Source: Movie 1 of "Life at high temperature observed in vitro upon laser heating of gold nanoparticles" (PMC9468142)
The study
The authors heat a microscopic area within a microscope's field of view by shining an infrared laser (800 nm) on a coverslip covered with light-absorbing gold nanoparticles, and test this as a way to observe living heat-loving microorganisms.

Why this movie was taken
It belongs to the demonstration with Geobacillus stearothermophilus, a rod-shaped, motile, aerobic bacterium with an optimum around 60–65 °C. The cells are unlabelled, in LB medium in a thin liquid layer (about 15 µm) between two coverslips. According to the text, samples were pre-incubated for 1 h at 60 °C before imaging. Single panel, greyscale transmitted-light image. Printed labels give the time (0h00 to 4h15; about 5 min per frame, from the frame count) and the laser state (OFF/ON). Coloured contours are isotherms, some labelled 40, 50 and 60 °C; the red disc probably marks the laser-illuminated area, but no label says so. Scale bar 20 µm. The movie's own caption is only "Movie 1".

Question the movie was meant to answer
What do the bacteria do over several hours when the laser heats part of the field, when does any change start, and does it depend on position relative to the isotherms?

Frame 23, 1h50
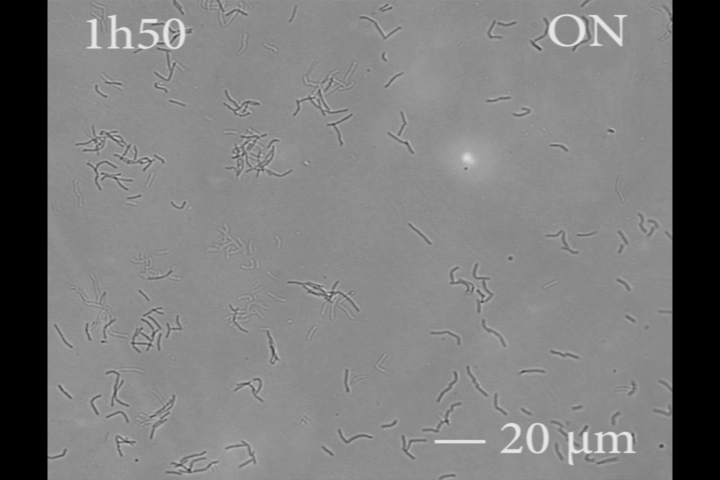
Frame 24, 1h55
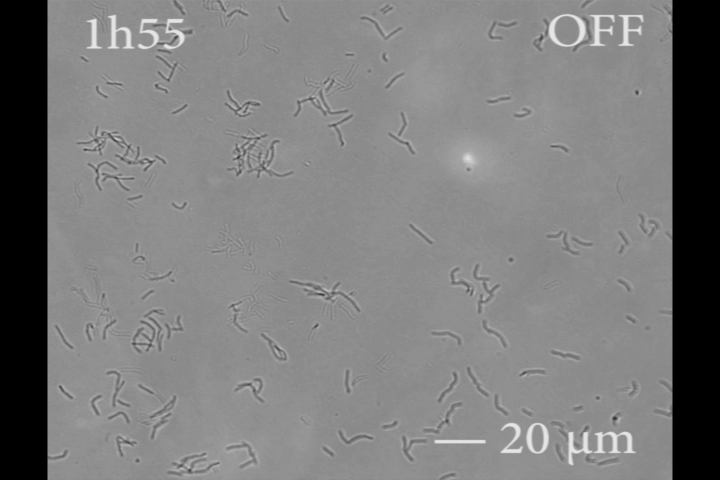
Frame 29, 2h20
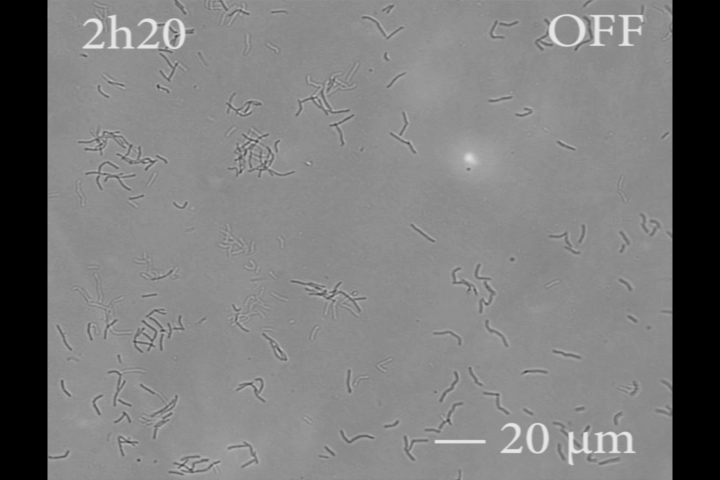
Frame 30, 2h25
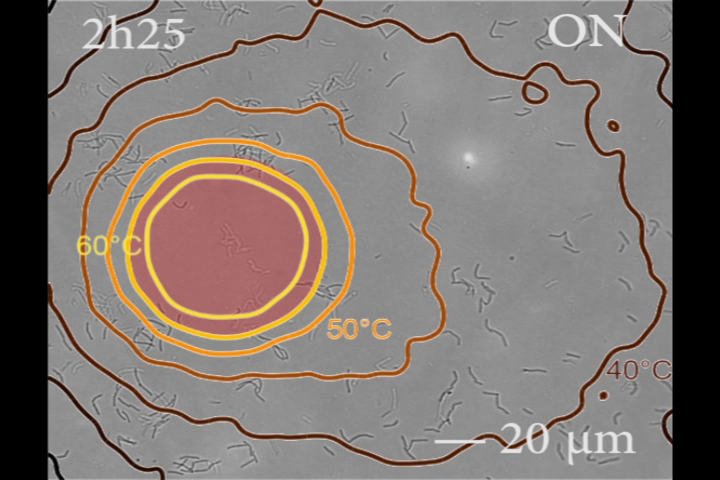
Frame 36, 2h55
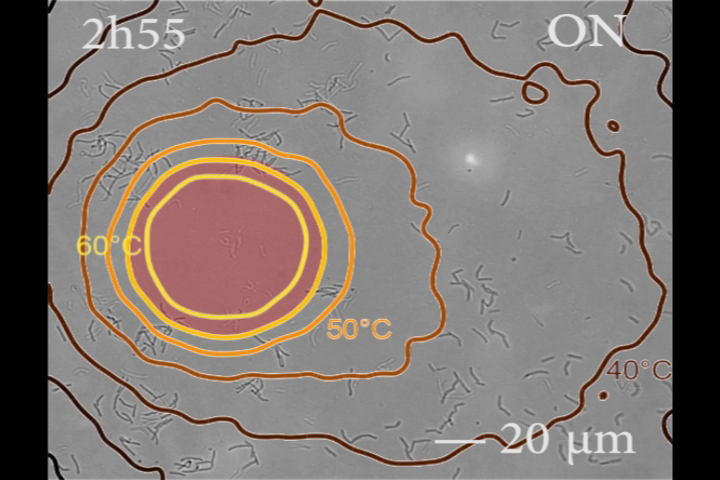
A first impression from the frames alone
Hot-zone cells are lost abruptly when the laser comes on, but not when it goes off. In the frames, the branched group at the hot edge and its dark curved rod persist from about 1h20 through the cold pause to 2h20, then are gone in the first reheated frame (2h25). The central cluster also loses flanking rods, and the dark chain goes at about the same time. The hooked cell turns faint by 2h30. The first switch-on (0h05) likewise brought rearrangement of hot chains, whereas switch-off (1h55) left colonies in place. This asymmetry suggests that the heating step itself releases or lifts cells. Possible causes, all inference, are a convective start-up flow, substrate or adhesin softening, sudden flagellar activation, or thermophoresis. With only two switch-on events, coincidence is possible.

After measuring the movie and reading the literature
Re-heating cleared bacteria once; cause untested
In one movie, both times a laser began heating a patch of attached heat-loving bacteria the cell-covered area in the hot spot shrank over the next 20-25 minutes, with the largest drop at the second start, while the single switch-off caused no lasting loss; why, and whether it is general, is untested.

The decisive tests are missing: killed cells, beads and video-rate on/off cycles cannot be run on these files. The closest replicate, pre-incubated cells in Movie 2, came out against the claim (13% unmatched in the hot disc, 19% far away). What follows is an observation about one field of cells.

Attached bacteria are heated in a disc, left unheated for half an hour, then heated again. After both switch-ons the cell-covered area in the disc fell: by 32% over frames 1-5 and by 51% over frames 29-35. Across the one pause it did not change (2640 to 2647 px). One branched group, present to the end of the pause, is gone in the first re-heated frame, and that interval has the largest unmatched area of 51 (25%). The ten intervals after the two starts average 10.9%, against 3.0% for other heating, a contrast reached by 1 of 506 circular shifts in a test made after seeing the data. Distant cells stay put.

Several measurements weaken this. Unmatched area in the pause averages 8%, and the switch-off interval, 11%, is nearly as high as the first switch-on, 13%; there it is a contrast dip that recovers. At the strictest threshold a pause interval exceeds the second switch-on, and the first switch-on ranks anywhere from third to thirteenth. Both starts coincide with the overlay appearing, with a single control interval. The hooked cell changed contrast and stayed. The loss is a spread of about 25 minutes rather than one event.

Elsewhere, loose cells in Movie 2 without pre-incubation clear the disc (area -46%, far -8%). Movie 3 is unclear and shows little or no net loss. In real-time Movie 5 nothing happens at the switch; later, 10-18% of the disc area is displaced, against about 5% outside.

The best account, at about 55%, is that warming mobilises loosely held cells. Whether they swam, were pushed by thermophoresis, were released by regulation or lysed is untested, and retained cells show no outward drift. Over-heating may contribute: the disc never regrew after the second start while the near ring almost doubled.

The source paper already reports thermophoretic drift and swimming at laser-on, with pre-incubation as the remedy. Its Fig S4 shows this movie as growth stills; other figures were read by caption only. Pseudomonas biofilms are known to shed on upward and not downward temperature steps. What remains new is small: pre-incubated, growing cells in one movie lost hot-zone area after both switch-ons.

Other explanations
(a) Coincidence with the usual come-and-go of cells: about 15%. For: only two events; mismatch of 53% occurs at 10>11 without a switch. Against: 1 of 506 circular shifts (post hoc), 2 of 2 net falls.
(b) Over-heating, damage or lysis of the core: about 12%. For: the disc never regrew after the second start (1814>1130 px while the near ring went 3642>7110); fitted Tmax 67 °C. Against: the disc grew in the first heating; one whole group gone within about 2 min of the stated switch time is quick for lysis.
(c) Local start-up convection or a jolt: about 8%. Against: far patches match; M5 shows nothing at the switch; the paper expects little convection in a 15 µm layer (not measured here).
(d) Overlay, contrast or focus: about 7% as sole cause. For: both switch-on intervals add the overlay; contrast flicker is real at frame 24; the hooked cell only changed contrast. Against: 22>23 control (one interval); losses after frame 30 do not recover.
(e) Regulated, temperature-cued dispersal as in Pseudomonas: untested here, a sub-case of the best account. Remaining about 3%: other.

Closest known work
Nearest opened: PMC9468142 (source): same species and method; cells drift out at laser-on unless pre-incubated, and some swim at once. Left as new: in M1, with pre-incubated cells per the text, hot-disc area fell after both switch-ons.
PMC4683393 (opened at passages): P. aeruginosa biofilms shed cells rapidly after an upward temperature step (2- to 3.3-fold for 7-12 °C; about 10% for 25 to 30 °C), and shedding falls 45-55% after a downward step. Same asymmetry; differs in species, mature biofilm under flow, bulk effluent measure. It already covers the general idea.
PMC9069135 (opened at passages): B. subtilis cells become immobilised on glass as temperature rises, contrary to the present reading.
PMC8445170 and PMC6420633: abstracts only. Six searches returned no report of Geobacillus colonies shed at laser switch-on; this is a limited search.

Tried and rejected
Stage drift or field-wide jolt (drift up to 0.45 px per frame; far patches match). Overlay as sole cause (22>23, one interval). Outward drift of retained disc cells: not found. Far-field turnover as a switch-on burst: rejected, it stays high to the end. First M5 segmentation too permissive, no excess, redone with temporal medians. My earlier wording 'switching off doesn't shed' was too strong by unmatched area (11% at switch-off) and now rests on net area and on groups still being visible.

